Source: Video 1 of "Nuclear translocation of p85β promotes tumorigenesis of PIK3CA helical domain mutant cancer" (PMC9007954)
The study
PI3K is made of a catalytic subunit (p110α, encoded by PIK3CA) and a regulatory subunit (such as p85β). The authors compare cancer cells carrying wild-type PIK3CA, helical domain mutations such as E545K, or kinase domain mutations such as H1047R, and ask how each affects the p85 proteins and tumour growth.

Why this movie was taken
It is live-cell imaging of cultured cells with p110α E545K fused to GFP (green) and p85β fused to mCherry (red); yellow means both signals overlap. Companion videos use wild-type p110α-GFP and p110α H1047R-GFP. Single panel, colours over what looks like a grey transmitted-light image. No nuclear marker is mentioned. The cell line, frame interval, total duration and scale are not given in the available text, and no clock or scale bar is visible in the frames seen. The file has 80 frames, but only about 17 are distinct, so many are repeats.

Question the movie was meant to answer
Where are p85β and p110α E545K in the cell relative to each other, and does this change over time?

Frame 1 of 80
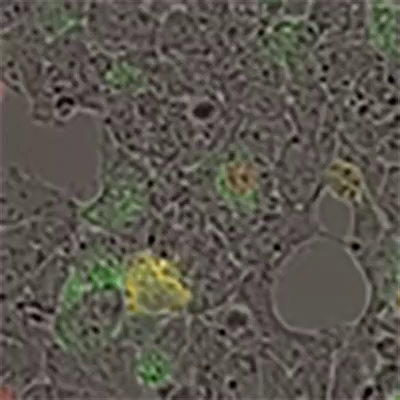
PI3K normally works at the membrane: growth-factor receptors recruit a dimer of p110α, the catalytic subunit, and a p85 subunit, and p110α then makes PIP3, which activates AKT. p85 both stabilises p110α and restrains it. In other work, E545K reverses a charge in the helical domain and weakens the inhibitory contact with p85's nSH2 domain, although the iSH2 domain normally still holds the two proteins together (PMC9837058). The movie asks whether p85β stays with this mutant or goes elsewhere in the cell.

The cells form a crowded, nearly confluent layer with a few cell-free gaps. Expression is uneven: several cells show only p110α E545K-GFP, and many show neither protein. In the brightest double-positive cell, the proteins overlap through the cytoplasm around a paler oval that is probably the nucleus, so much of the p85β could be in complex with p110α, though overlap at this resolution cannot prove binding. A small cell beside a gap also carries both. In a cell near the centre, by contrast, p85β-mCherry is confined to a compact patch, while p110α E545K is about as bright over the patch as around it. The p85β is thus more restricted, but p110α is not excluded from the same place in this projected view. The patch is about the size of a nucleus, but without a nuclear marker its identity is a guess, and one frame cannot show how p85β got there.

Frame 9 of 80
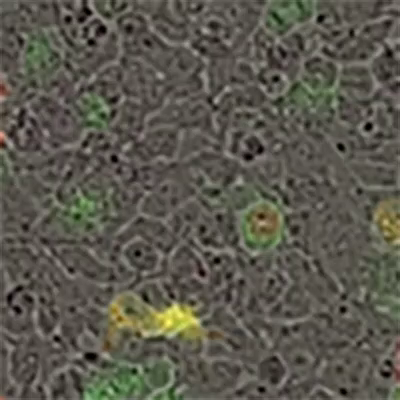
The layer has closed over its cell-free gaps, as cells spread and shifted together, and clearer polygonal borders now mark the packed cells. Through this rearrangement, the central cell still confines its p85β-mCherry to a compact inner region, while p110α E545K-GFP now forms a sharper rim around it as the cell rounds up. The separation is partial: p110α is about 1.4 times brighter in the rim than over the p85β patch, where it remains clearly present. The patch's persistence favours a real compartment, probably the nucleus, over a chance overlap of cells. Rounding could precede division or reflect stress, and a vacuole or engulfed material remains possible. Because p85β was already inside at the start, this interval shows retention, not entry.

The bright double-positive cell has apparently stretched, unless two touching cells now make up this shape. Both proteins overlap most strongly at one end, while a paler oval, possibly its nucleus, holds little of either. Its tapered margins look relatively richer in p85β. The degree of separation therefore differs between cells, perhaps because their p85β-to-p110α expression ratios differ.

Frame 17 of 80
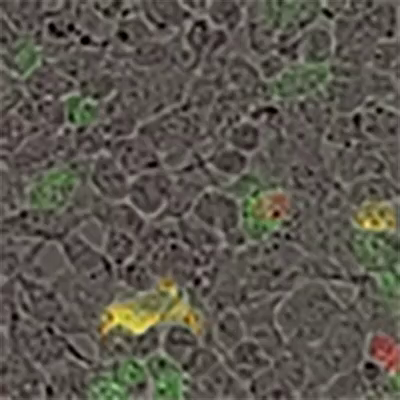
The central cell still holds p85β-mCherry in a patch and p110α E545K-GFP more widely, but the arrangement has changed. The p85β patch now sits at one side and reaches the cell's edge, while p110α forms a crescent around the rest and is still detectable over the patch. The cell has lost its rounded outline without visibly dividing. An off-centre nucleus could give this layout, but so could a p85β-rich cell pressed against, lying over or partly engulfed by a p110α-expressing neighbour. My earlier preference for a nuclear compartment over overlapping cells is therefore weaker. A cell with strong p85β and little p110α, now more fully in view near the edge, shows that such cells exist here. At another part of the edge, what is probably the small double-positive cell from the start has brightened, with both signals up about threefold since then, as if the two proteins accumulate together there.

The bright double-positive cell, or pair, has remodelled into several short arms. Both proteins now overlap most along a different side, beside the paler oval, while the arm tips remain relatively p85β-rich. Their joint redistribution fits a shared complex, though moving or thicker cytoplasm would carry both proteins anyway.

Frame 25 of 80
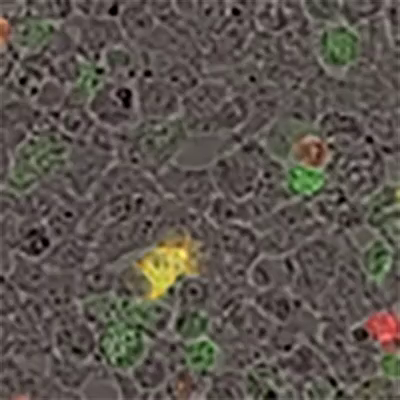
The supposed central cell now looks like two bodies side by side: a rounded p85β-mCherry body with its own sharp border, touching a compact p110α E545K-GFP body. If this is the same pair, my earlier nuclear reading is probably wrong; much of its displacement is shared with the bright double-positive cell, as if the layer or field had shifted, which makes the match plausible. Two cells that had overlapped, or one released after partial engulfment, explain the layout better. Unequal division or fragmentation remains possible, since the separation itself fell between frames. The p85β body also carries some p110α, whereas the p110α body has almost no p85β, and a faint p110α haze lies beside them, perhaps a thin third cell. Unequal expression between cells could then account for p85β and p110α appearing apart, without the complex dissociating.

The bright double-positive cell, or pair, has pulled in its long arms and compacted, putting out a ragged fringe of short projections on one side. These may be ruffles or retraction fibres. Both proteins still overlap through the cell body and are excluded from small spots, perhaps vacuoles. The fringe remains dimmer and relatively p85β-rich, so it does not show the complex concentrating at the cell edge.

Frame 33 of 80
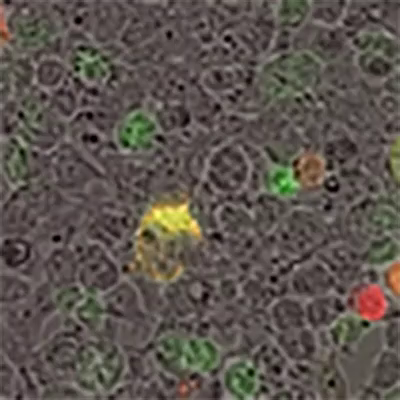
The bright double-positive cell, or pair, has respread into two zones. A thick cap, where p85β and p110α E545K overlap most strongly, now occupies the side that bore the ragged fringe. That makes ruffles plausible for the fringe, but the cell has shifted no further than a p85β-rich neighbour, so a real advance is not shown and retraction fibres remain possible. Behind the cap lies a dim, mottled region with a thin, relatively p85β-rich rim. This is probably flattened cytoplasm around a nucleus or vacuoles, though a cell wrapped around a neighbour would look similar. The two proteins again move together, but the bright cap may reflect thickness rather than recruitment to a membrane.

The separate p85β and p110α bodies remain in contact but have swung around each other, and each has kept mainly its own protein. That strengthens the case for two cells with unequal expression, or fragments, over compartments of one cell. The p85β body is as bright as before but more even, without its inner spot, and it now carries slightly more p110α, about half its p85β signal as displayed. The p110α body still has almost no p85β. The p85β-rich cell near the edge has rounded up, which could reflect stress, detachment or approaching division.

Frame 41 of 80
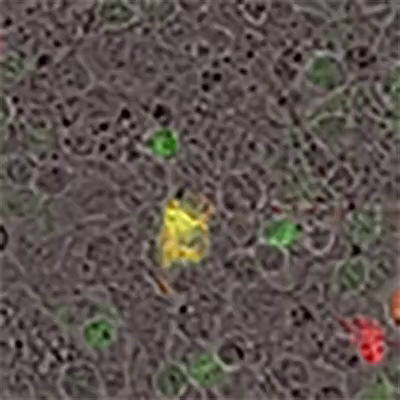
The p85β-rich cell near the edge has respread, sending a ragged fan of projections to one side, with dark, vacuole-like spots in its body. Its rounding was therefore reversible, which argues against death or permanent detachment. No daughter is visible, though division between frames cannot be excluded. p85β-mCherry fills the cell out into the fan with no detectable p110α E545K-GFP, showing that p85β can be widespread without tagged p110α; untagged p110α would be invisible.

The rounded p85β body is gone from beside its p110α partner. Faint p85β-rich streaks nearby could be that cell spread thin, or its remains, while the p110α body is dimmer, only slightly larger, and has gained no p85β. This fits separate cells better than parts of one.

The bright double-positive cell, or pair, no longer has a single cap: both proteins now surround a paler region. A p85β-rich sliver behind it is probably a retracting tail. The overlap again follows cell shape, with no clear p85β departure.

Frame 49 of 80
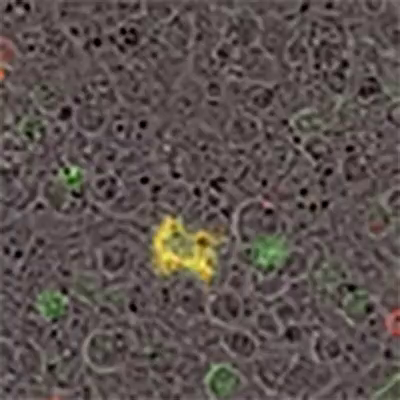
The bright double-positive cell, or pair, has pulled in its trailing side and become a squat body with several short corner arms. The p85β-rich sliver behind it is gone, which fits the retracting-tail reading, though it could have broken off. p85β-mCherry and p110α E545K-GFP now overlap more evenly in a band around a paler centre, and smaller dark spots nearby are probably vacuoles. If that centre is the nucleus, neither protein is building up there. Only one arm tip still looks clearly p85β-rich, so the earlier peripheral imbalance was partly transient and may have followed thin, fast-changing protrusions.

The p110α-only neighbour has become broader, dimmer and hazier, as expected if the cell flattened, and it still shows no obvious p85β. The p85β-rich streaks beside it have dwindled to a speck, which favours remains or a departing process over a healthy spread cell.

At the field edge, a p85β-rich cell shows a bright rim around a pale centre. It may be the fan-bearing cell moving out of view, but its identity is uncertain.

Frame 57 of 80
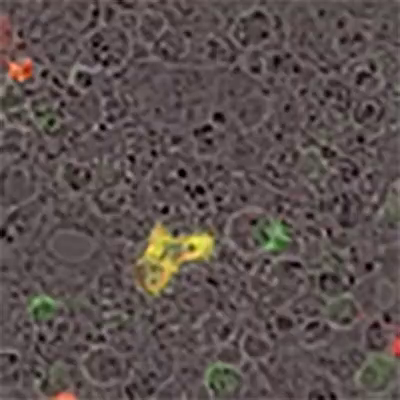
The bright double-positive cell, or pair, has reshaped from a squat block into three lobes joined by narrower bridges, and p85β-mCherry and p110α E545K-GFP have moved into them together. Overlap is strongest in the lobe facing the p110α-only neighbour, around one dark, probably vacuolar spot. The former pale centre has shrunk to a gap between lobes, while another lobe now shows a dimmer rounded region with a relatively p85β-rich rim. The nucleus may have shifted there, but two touching cells, or one wrapped around a neighbour, would look similar, so my nuclear reading of the pale centre is less secure. Neither protein clearly leaves the other.

The p110α-only neighbour has become sharper and star-shaped, with short arms and still no obvious p85β. It has probably contracted and put out protrusions, though its earlier haze may have been defocus rather than the flattening I suggested.

A compact cell near another edge is p85β-rich with some p110α, again showing that the expression ratio varies between cells.

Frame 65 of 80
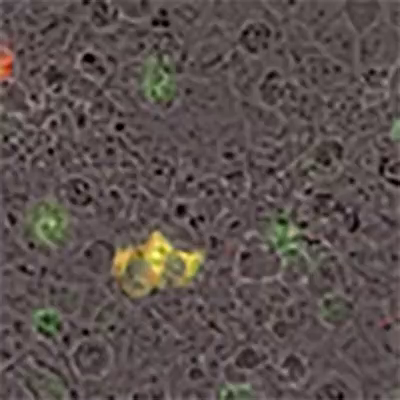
The bright double-positive body has drawn its lobes together around two pale, nucleus-sized ovals, with a bridge rich in both proteins between them. Two touching cells now look likelier than one, although a binucleate cell or large vacuoles would look similar, and no division was seen. If the ovals are nuclei, p85β-mCherry and p110α E545K-GFP both remain mainly cytoplasmic: over the ovals each falls to roughly a fifth to a third of the surrounding signal, and p85β falls at least as far as p110α. The side away from the p110α-rich neighbour looks relatively richer in p85β, which could reflect different expression in two partners. The bright bridge may simply be thick or overlapping cytoplasm.

That neighbour has loosened into a ragged, patchy shape; one tiny pale spot hints at both signals but is too small to show p85β recruitment. Two other mottled cells now show clear p110α; one has little p85β, but the other carries a weak p85β signal, so expression is graded rather than all-or-none. They may have raised expression, migrated in or come into focus. The compact p85β-rich cell is now cut by the field edge, while p85β-rich cells at two other edges have gone, probably out of view, so their fate is unknown.

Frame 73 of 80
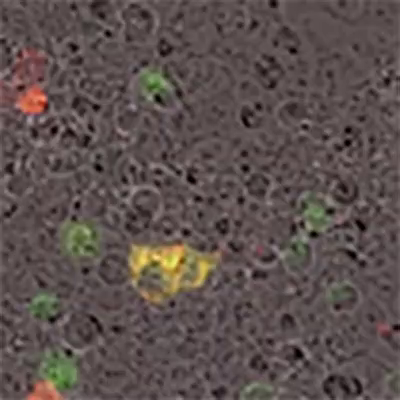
The bright double-positive body has spread and straightened one side while keeping two pale, nucleus-sized ovals. Their persistence makes nuclei likelier than passing vacuoles, though two touching cells and one binucleate cell remain equally possible. p85β-mCherry and p110α E545K-GFP still share the surrounding cytoplasm and the bridge between the ovals. Both are depleted over the ovals, strongly in one and to a little under half in the other, with p85β no better retained than p110α, which argues against selective entry of p85β into these nuclei. Small p85β-rich patches along the margin and at one tip again show local imbalance, but not lasting separation.

At one edge, a compact p85β-rich cell has come further into view beside a dimmer, spread p85β-positive body. At another edge, a p85β-rich body now abuts a p110α-rich cell; the p85β body carries some p110α, but each keeps mainly its own protein. This resembles the earlier central pair and supports unequal expression between neighbours over dissociation within one cell.

The p110α-rich neighbour has rounded up and moved away from the double-positive body; a second p110α-positive cell is now clearer beside it.

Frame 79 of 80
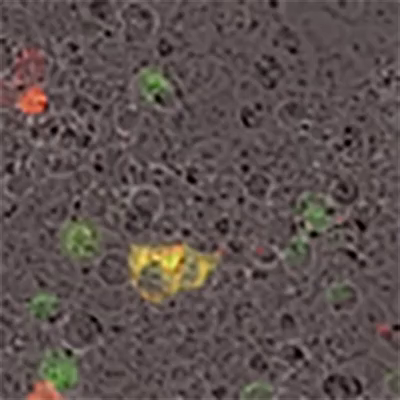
The cells show no visible change over this interval: p85β-mCherry and p110α E545K-GFP stay where they were in every cell, and even fine cell borders match. This is one time point held, since the frames differ only by small compression changes, so it says nothing about how stable the complex or the cell shapes are.

The movie therefore ends with both proteins sharing the cytoplasm of the bright double-positive body and depleted over its two probable nuclei, p85β at least as much as p110α. The small p85β-rich patches along its margin show local differences in ratio, but this movie does not clearly show p85β leaving p110α E545K or entering a nucleus. Cells dominated by one protein are best explained by unequal expression, although a dim nuclear pool, or release of p85β within the cytoplasm, could be missed here. Testing those would need a nuclear marker, fractionation or a binding assay.

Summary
P85 normally stabilises and restrains p110α, and recruits it to activated receptors at the membrane. There p110α makes PIP3, which drives AKT signalling and actin remodelling. E545K weakens p85's nSH2 inhibitory contact, although the iSH2 contact normally still holds the dimer together (PMC9837058).

No clock is visible, so times are frame numbers; the file holds ten distinct time points, the last from frame 73. The large cell-free gaps of frame 1 had closed by frame 9. The brightest double-positive body, one cell or a touching pair, reshaped repeatedly: a ragged fringe (25), a band around a paler region with a trailing sliver (41), then lobes gathered around two probable nuclei (65). p85β and p110α E545K mostly redistributed together.

A central p85β patch lying within a wider p110α signal (1–9) first looked nuclear. By frame 25, what was probably the same structure appeared as two adjoining bodies, the p85β one also carrying some p110α, and the p85β body was gone by 41. Other cells were dominated by one protein.

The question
The movie answers partly. In the bright double-positive body, p85β and p110α E545K overlap through the cytoplasm throughout, and their overall signal ratio changes little (p85β:p110α about 0.9 to 1.2 as displayed). Over the two probable nuclei both are depleted (65–73), p85β to about 0.1–0.4 and p110α to about 0.2–0.5 of the surrounding signal, so p85β is not selectively retained there.

The best candidate for nuclear p85β is the central cell in frames 1–9, but p110α was present over that patch too. Frame 25 favours two separate bodies, though tracking is uncertain, so a nuclear pool is not excluded. p85β was already inside at frame 1, so no entry is seen. Overlap does not prove binding, and without a nuclear marker, dissociation and modest nuclear accumulation remain untested.

The companion movies do not make E545K stand out. In Video 3, two pale ovals of one cell (frame 33) keep about 0.6–0.7 of the surrounding p85β but only 0.1–0.2 of the p110α, and by frame 81 p85β is concentrated inside a rounded cell with a p110α-rich rim. In Video 2 both proteins overlap while p85β gains relative to p110α. Which companion is wild type and which H1047R is not stated here, and each follows essentially one bright cell, so these comparisons are anecdotal.

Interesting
1. p85β is relatively enriched at tips and thin or ragged margins of the double-positive body at several time points (9, 17, 25, 33, 41, 73). It could have a p110α-independent role in protrusions, since p85β recruits active Cdc42 and Rac1 to adhesion contacts in other work (PMC7458397). Confidence is low, because thickness and unequal fluorophore brightness could mimic this. Ratiometric TIRF with a membrane marker, plus p85β mutants unable to bind p110α, would test it.

2. Some p85β-rich cells show no detectable tagged p110α, and one respread with a fan of projections (41). p85β may accumulate without matching p110α, perhaps as free p85β or bound to untagged p110α; in mouse fibroblasts p85β is normally in modest excess (PMC7458397). I am confident of the unequal signals, but not of free p85β. Single-cell quantification, native gels and co-immunoprecipitation would help.

3. The round p85β body beside a p110α cell (25–33) was gone by 41, with streaks nearby. This could be cell death, engulfment and release, or departure. Confidence is low. Faster confocal z-stacks with membrane, nuclear and caspase reporters would distinguish them.

